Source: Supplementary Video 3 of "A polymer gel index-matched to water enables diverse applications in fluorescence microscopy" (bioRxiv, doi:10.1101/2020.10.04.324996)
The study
The authors test BIO-133, a UV-curable polymer, as a material for growing, holding and imaging live samples. They image cultured cells, Drosophila tissue and C. elegans with several kinds of fluorescence microscope.

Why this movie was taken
It is part of the tests on cultured cells. Live human U2OS cells were grown on a 50 µm BIO-133 film in a glass-bottom dish and imaged through the glass and film by instant structured illumination microscopy (iSIM, a super-resolution method; 60x, NA 1.2 water objective, 488 nm). No drug was given. The cells express mEmerald-Tomm20, which marks the outer mitochondrial membrane (shown in grey). Each frame is a maximum intensity projection of a deconvolved volume (8 slices, 0.25 µm apart), bleach-corrected and median filtered. There are 25 volumes, 3 s apart; the printed clock runs from 0 to 72 s. The yellow boxed region is enlarged in the inset. Scale bars 5 µm (main view) and 2 µm (inset).

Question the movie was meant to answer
When imaged through the polymer film, what detail can be seen in the labelled mitochondria, and what, if anything, changes in them over time?

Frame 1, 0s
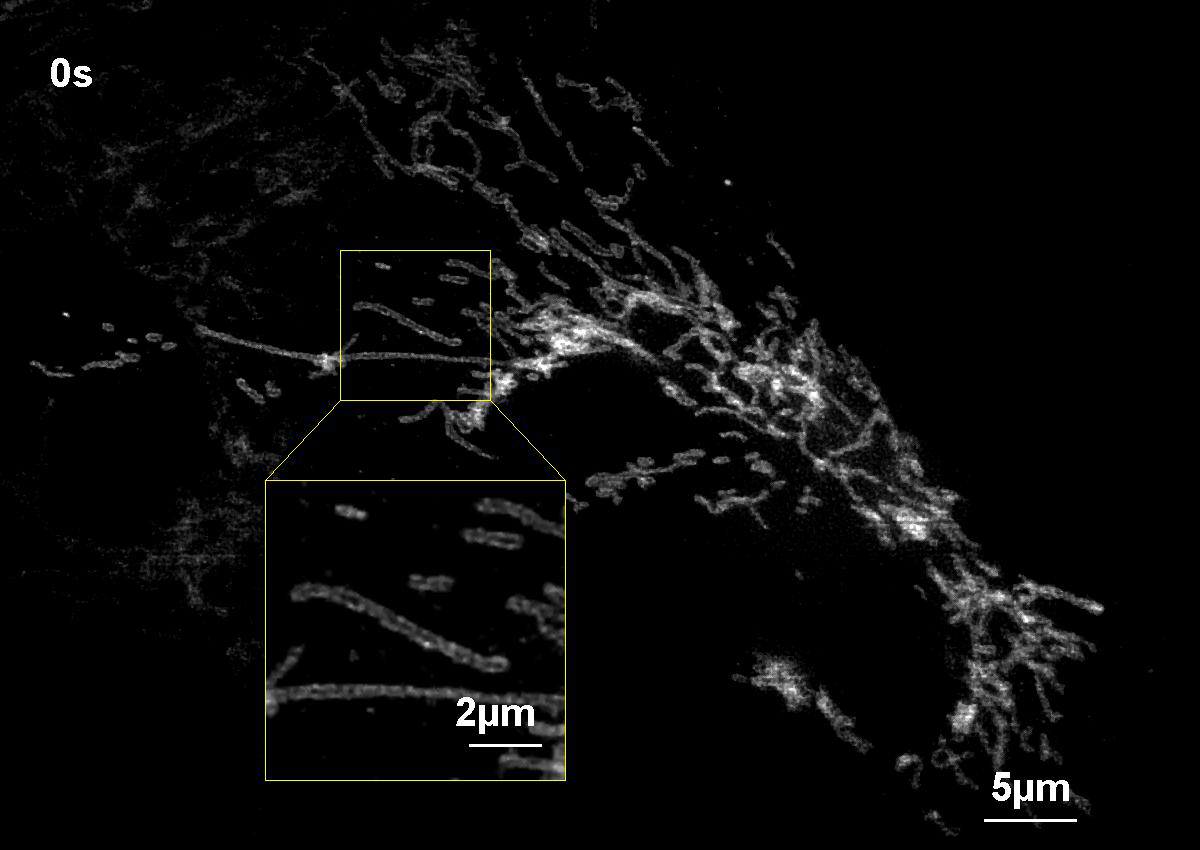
These human osteosarcoma cells hold a population of mitochondria, each enclosed by two membranes. Tomm20 is a receptor subunit of the protein import complex in the outer membrane, so the mEmerald tag traces each organelle's surface and leaves its matrix and cristae unlabelled. In mammalian cells generally, motors pull mitochondria along microtubules, mitofusins and OPA1 fuse them, and Drp1 constricts and divides them, often where the ER crosses. The unperturbed cells offer a test of whether the outer membrane can be resolved through the polymer and whether movement, fusion or fission can be followed over 72 s.

At the start the mitochondria are mostly tubular, with no widespread swelling or fragmentation, which argues against gross stress. They crowd into a dense band through the cell body, skirting dark areas that probably include the nucleus, and thin out into separate tubules in the flatter periphery. In the boxed region the membrane appears as paired edges around a dimmer lumen, closing into a rounded cap at the tip of a tubule about 6 µm long. Near it lie organelles only 1–1.5 µm long, and below runs a much longer, nearly straight tubule, probably stretched along a microtubule track. The fainter mitochondria to one side probably belong to a neighbour expressing less marker or lying partly out of the imaged depth. One frame cannot show which tubules are moving, joining or dividing.

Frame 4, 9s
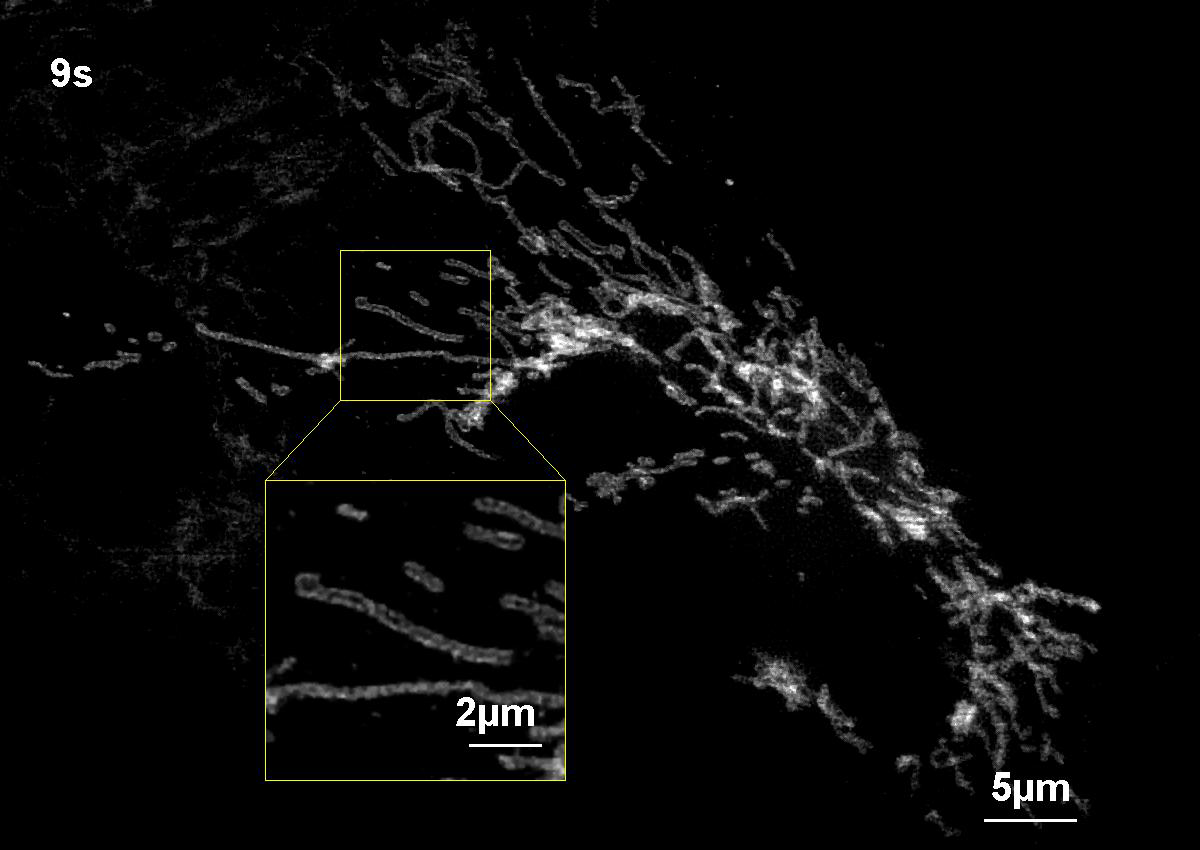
The boxed mitochondria bend and pivot more than they travel over these 9 s, but toward the cell margin others part and join. In the box, one short mitochondrion swings by nearly 30° in 3 s and about 10° more by 6 s, then holds its angle, as if one end was briefly pulled by a motor or shifting filament; jostling is also possible. The 6 µm tubule stays whole while its outer tip becomes rounder at 9 s, by curling or local swelling. The long tubule becomes wavy with a kink, so its tension has probably eased or its track has buckled.

Beside a looped mitochondrion outside the box, a tubule linked to a neighbour by a thin, dim bridge at 0 s is separate by 3 s; the gap reaches 0.7 µm and both tips round up. That fits a division, though an end-to-end contact could also have let go. Farther along the margin, a 2 µm mitochondrion lies 0.5 µm beyond a thin tubule's tip; the gap shrinks to 0.3 µm by 6 s, and the two form one continuous line at 9 s. Also at 9 s, a branch from the loop meets a neighbour's side branch tip to tip. The outer membrane marker cannot tell fusion from close docking.

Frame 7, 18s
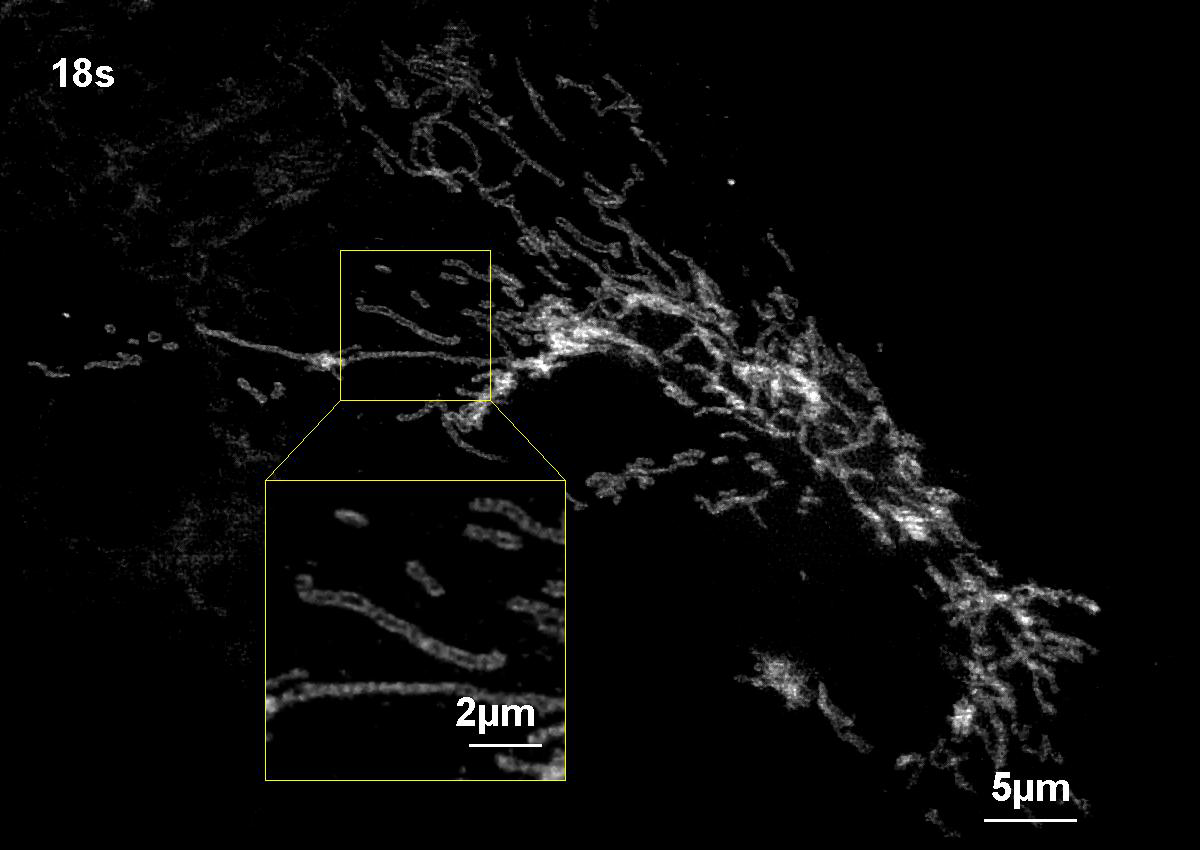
The clearest event is that the 2 µm mitochondrion at the cell margin leaves the tubule it joined. The pair stays one continuous line through 15 s; by 18 s the tubule ends where it did before, and a mitochondrion of the same 2 µm length lies 1.8 µm nearer the crowded cell body, having moved at about 0.6 µm/s. Separation at the old join followed by a fast run suggests docking or a brief fusion, with motors then pulling the pieces apart. Fusion soon followed by fission is known in HeLa cells [PMC3359327], but outer membrane signal alone cannot show that contents were shared. The loop's tip-to-tip bridge likewise parts by 12 s.

In the box, the 6 µm tubule's outer tip becomes a hook by 15 s while the shaft keeps its width, which favours curling over swelling. The long tubule's bump at 12 s smooths by 15–18 s, though its kink near the cell body persists. In Xenopus melanocytes, microtubules pass their own jitter to mitochondria and bend them [PMC10008531], and the same may be happening here. The short mitochondrion looks waisted at 12–15 s but stays in one piece.

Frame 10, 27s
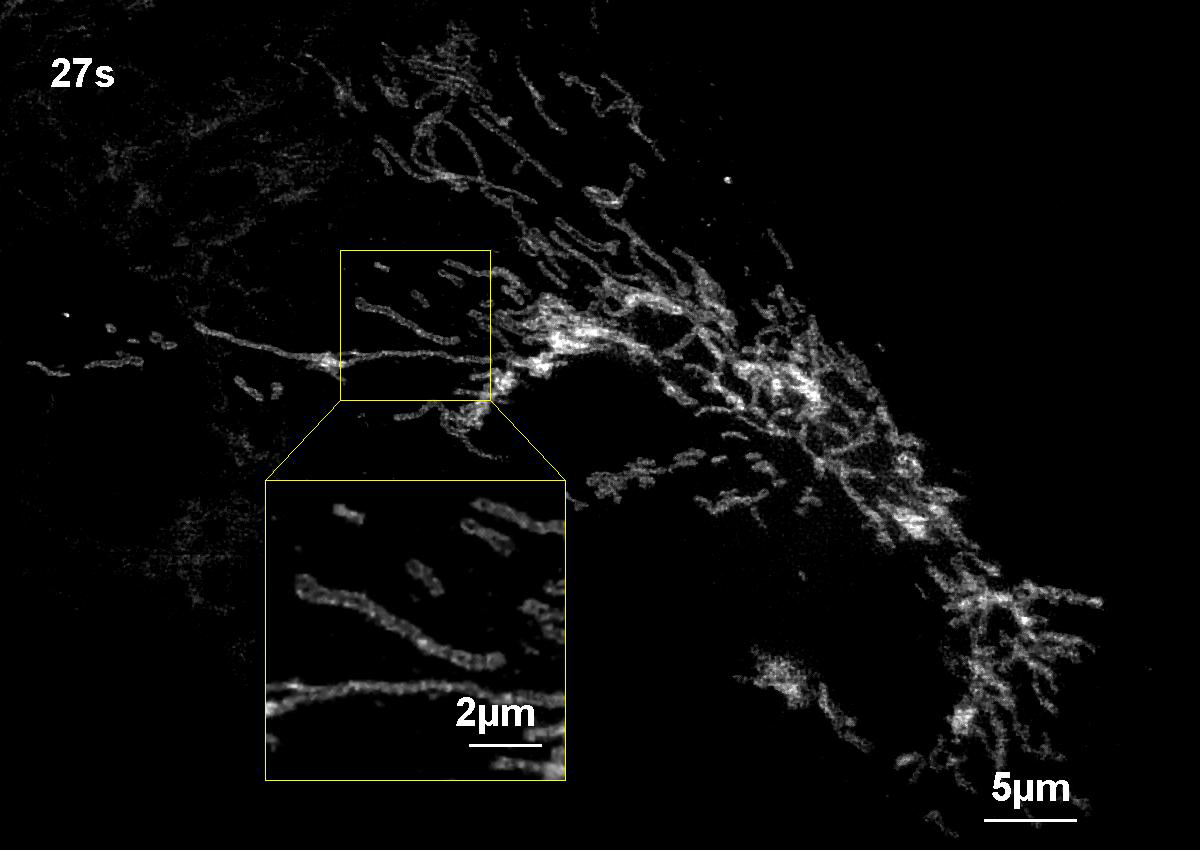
The boxed mitochondria keep flexing without net travel, while outside the box a tubule is drawn out quickly. The branch of the loop that had bridged to its neighbour grows from about 1.4 to 2.9 µm in free length between 21 and 27 s, at roughly 0.25 µm/s, and points toward the crowded cell body. Motors pulling its tip along a microtubule would produce such a straight extension, though the whole branch could also have slid out from the loop. The mitochondrion that ran inward by 18 s now lies against another one at its stopping place, and their outlines can no longer be separated.

In the box, the 6 µm tubule's hooked tip opens by 21–24 s into a blunt, slightly broadened cap while the shaft keeps its width, so its bend is reversible; slight local swelling of the tip is not excluded. The waisted mitochondrion narrows to about half its width at 24 s, then fills out by 27 s without dividing, so a constriction need not lead to fission. Near the cell body a short mitochondrion tilts away from its longer neighbour, and their closeness has not led to fusion. The short process beside the long tubule now lies nearly flat against it.

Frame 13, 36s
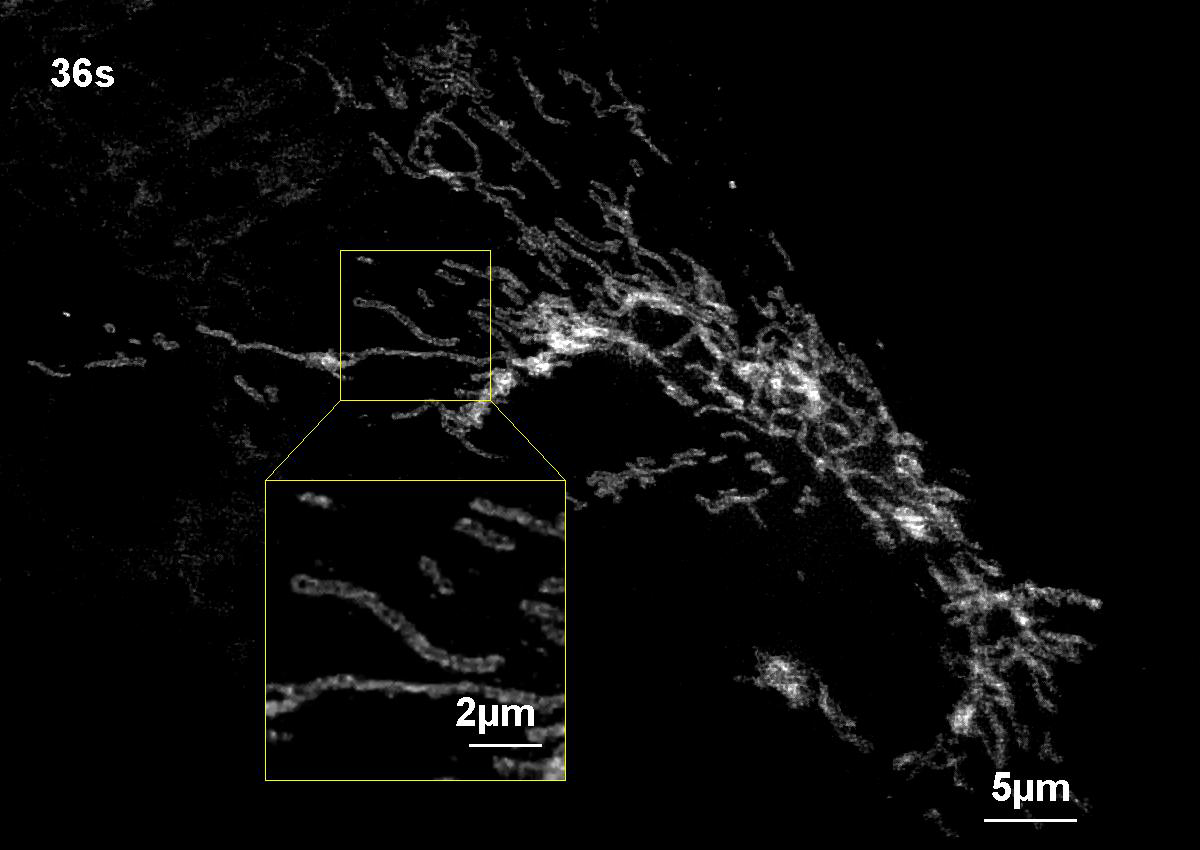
One short mitochondrion now makes the first clear net journey in the boxed region. The smallest one, farthest from the long tubule, holds its place until 30 s, then moves about 1 µm away from the crowded cell body by 36 s, roughly along its own axis. That pause followed by a directed run at about 0.15 µm/s fits transport on a microtubule, probably by kinesin if the plus ends point outward, though cytoplasmic flow is possible. Its neighbours do not move with it, which argues against stage drift.

The 6 µm tubule deepens its S bend but stays continuous. Its outer tip forms a ring of outer membrane around a dim centre at 30–33 s, then narrows by 36 s, so lasting swelling is unlikely. The small mitochondrion beside it pinches again at 33 s, to less than half its width, then recovers by 36 s without dividing. Outside the box, the loop's drawn-out branch shortens from 2.9 to about 2.3 µm by 33 s, so its extension was partly elastic or the pull has eased. No definite fission or fusion is visible in the box.

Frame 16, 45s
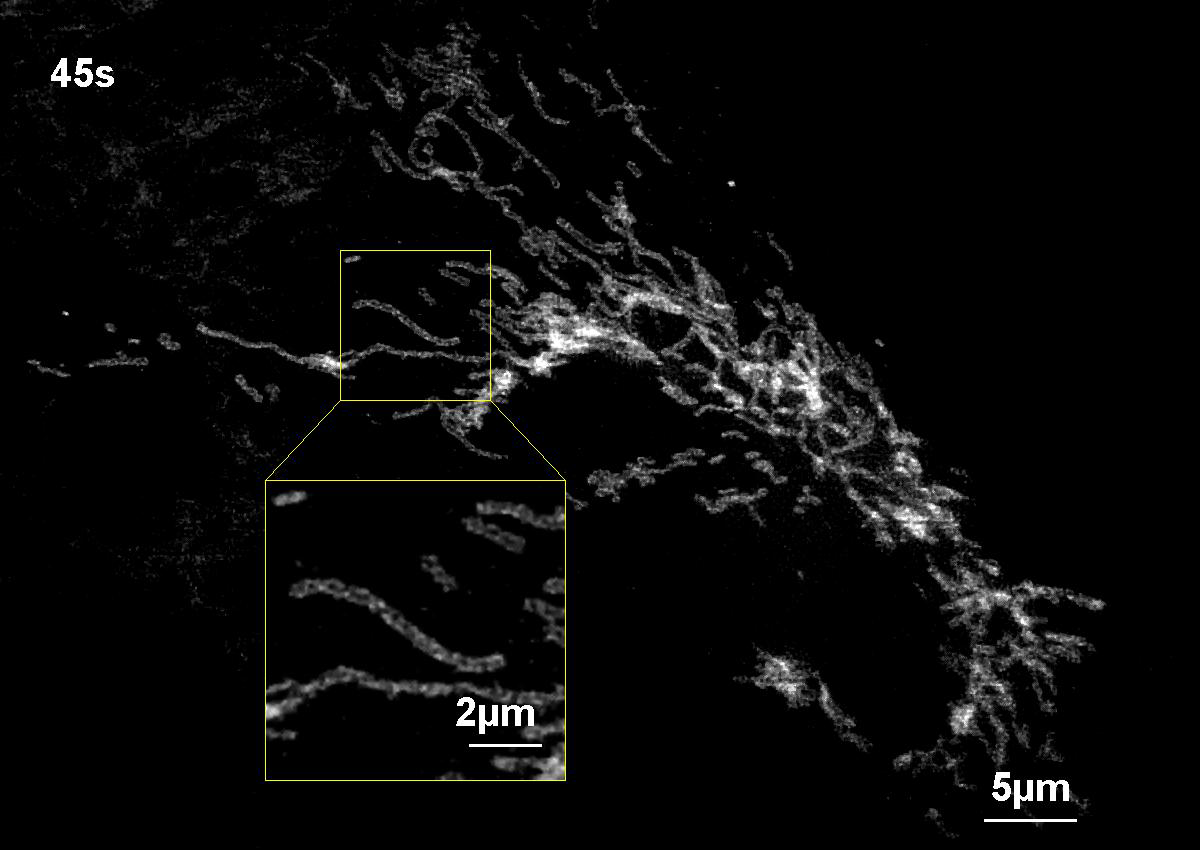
The smallest mitochondrion in the boxed region keeps travelling away from the crowded cell body, but in steps: about 0.4 µm by 39 s, almost nothing by 42 s, then roughly another 0.2 µm by 45 s. Moving and pausing in one direction strengthens the case for motor transport over steady cytoplasmic flow, since motors can stall or detach, though an uneven local current could look similar.

The long tubule's gentle arch sharpens into an angular bend by 42 s and holds it at 45 s, as if one point were pulled sideways or the tubule were compressed against a fixed point. The 6 µm tubule does the opposite, easing its deep S while its outer tip opens and narrows without lasting swelling. The small mitochondrion beside it still looks waisted yet intact, so its waist has not so far led to division. Nearer the cell body, two mitochondria bring their tips close again, but their outlines stay distinct, giving no sign of fusion.

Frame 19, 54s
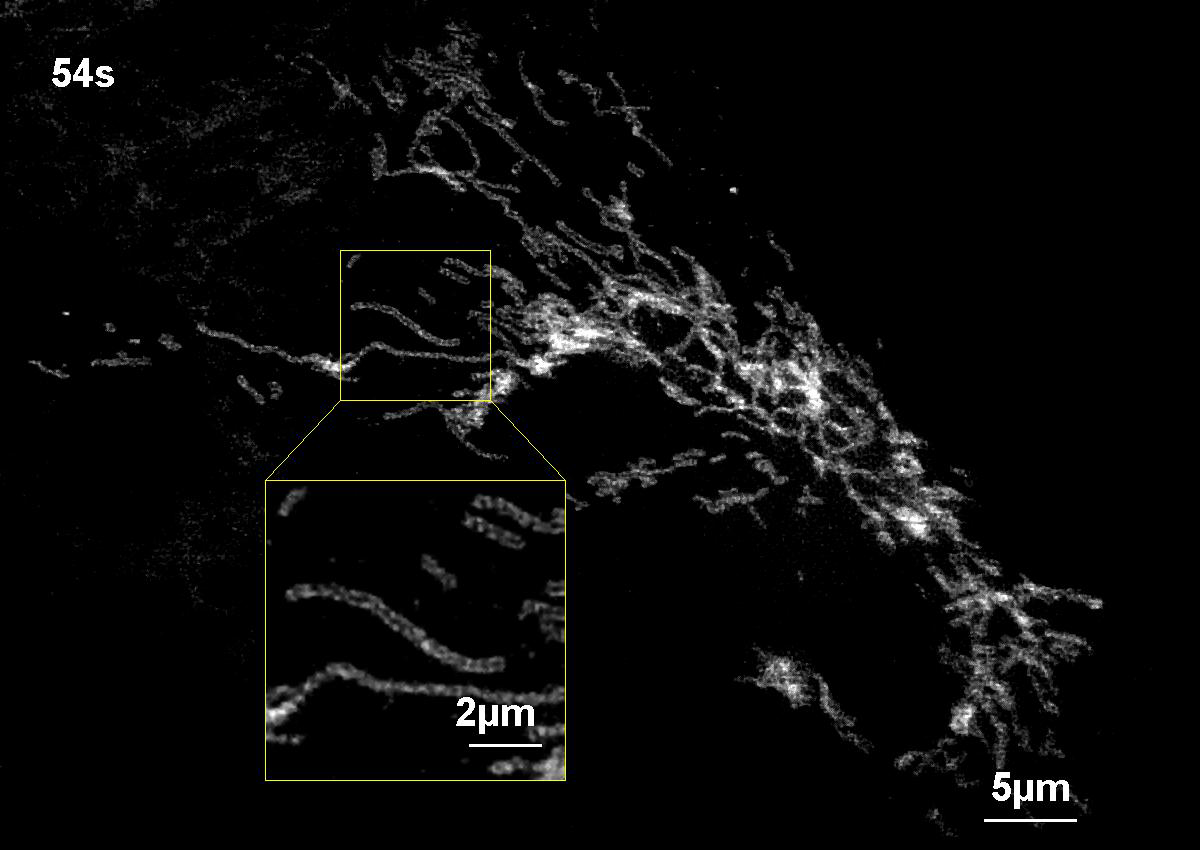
The smallest mitochondrion's outward run appears to end here, and it turns instead. It edges a further 0.2 µm or so away from the cell body by 48 s, then advances no more and swings from lying nearly flat to standing steeply, with most of the turn after 51 s. A run giving way to a pivot suggests that one end stayed attached while the other was released or pulled onto a crossing track, although local flow could also turn it.

The long tubule keeps its bend while its outer limb steepens, which fits a lasting local constraint better than a passing flex. The 6 µm tubule holds its shallow S, and the waisted mitochondrion beside it is still whole. The two mitochondria near the cell body stay separate.

Outside the box, the tubule that separated from its neighbour in the first 3 s changes course beside the looped mitochondrion. Its outer limb, which had lain oblique and parallel to a shorter mitochondrion, swings onto it between 45 and 51 s and stands upright along it, while its base straightens toward the loop. A motor or a moving track could drag the limb sideways; overlap or contact cannot be told from fusion.

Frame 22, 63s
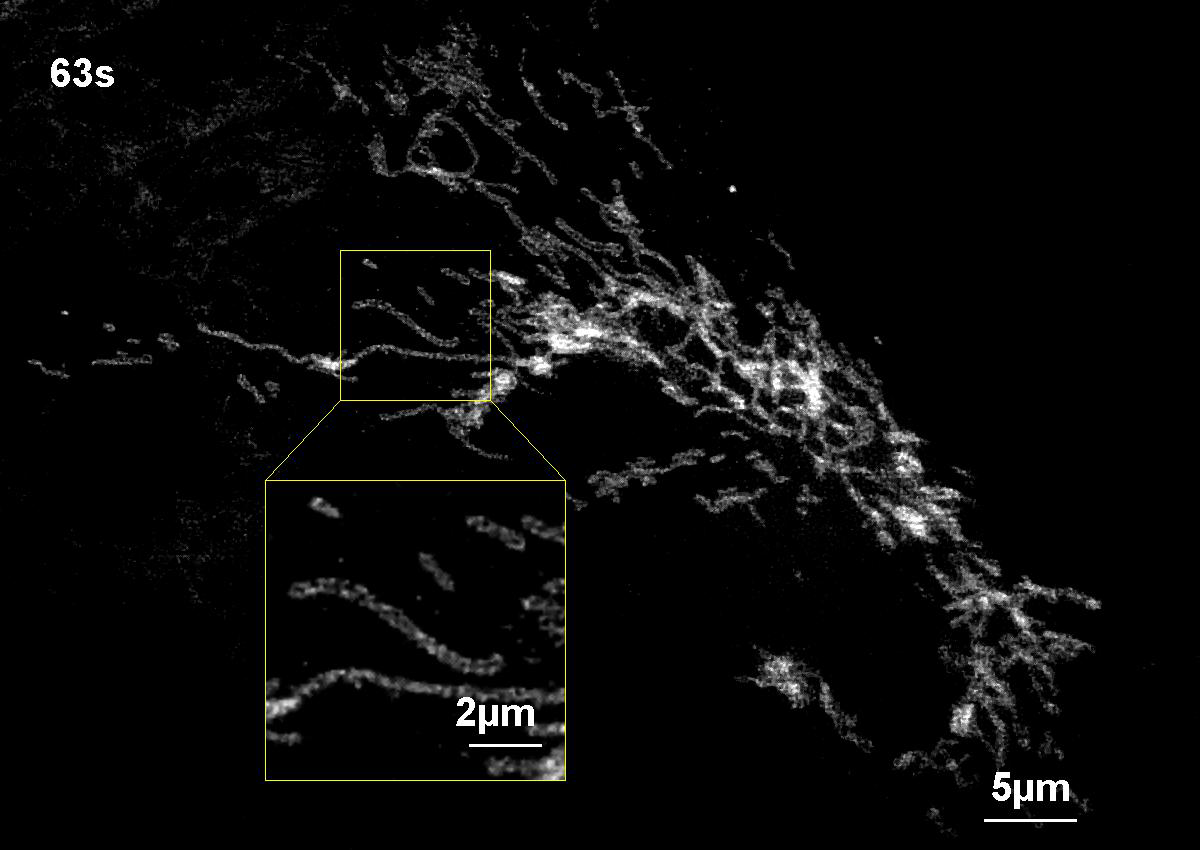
The smallest mitochondrion now reverses. It tips past upright in the same sense as before, leans the opposite way by 60 s, and by 63 s lies flatter and roughly 0.9 µm back toward the cell body. Its earlier pivot was therefore a prelude to reversal rather than the end of its travel. Such switching fits opposing motors, probably kinesin giving way to dynein, more easily than steady one-way flow, though neither motor is labelled; mitochondrial TRAK adaptors can engage both [PMC8319186].

Near the cell body, the longer of the two adjacent mitochondria withdraws about 1.4 µm inward, mostly by 57 s, and stops by 60 s. Its partner stays put, so their closeness ended in separation without fusion. Marker signal farther along its path brightens by about half at 57 s and stays bright, probably where it bunches or overlaps others.

The long tubule shows a step at the foot of its bend at 57 s but is smooth and whole again at 60 s, so it bent or shifted rather than broke. The bend rounds into an arch by 60–63 s, weakening my suggestion of a lasting constraint. The 6 µm tubule stays whole as its inner tip curls up. The waisted mitochondrion pinches at 57 s and evens out by 63 s without dividing.

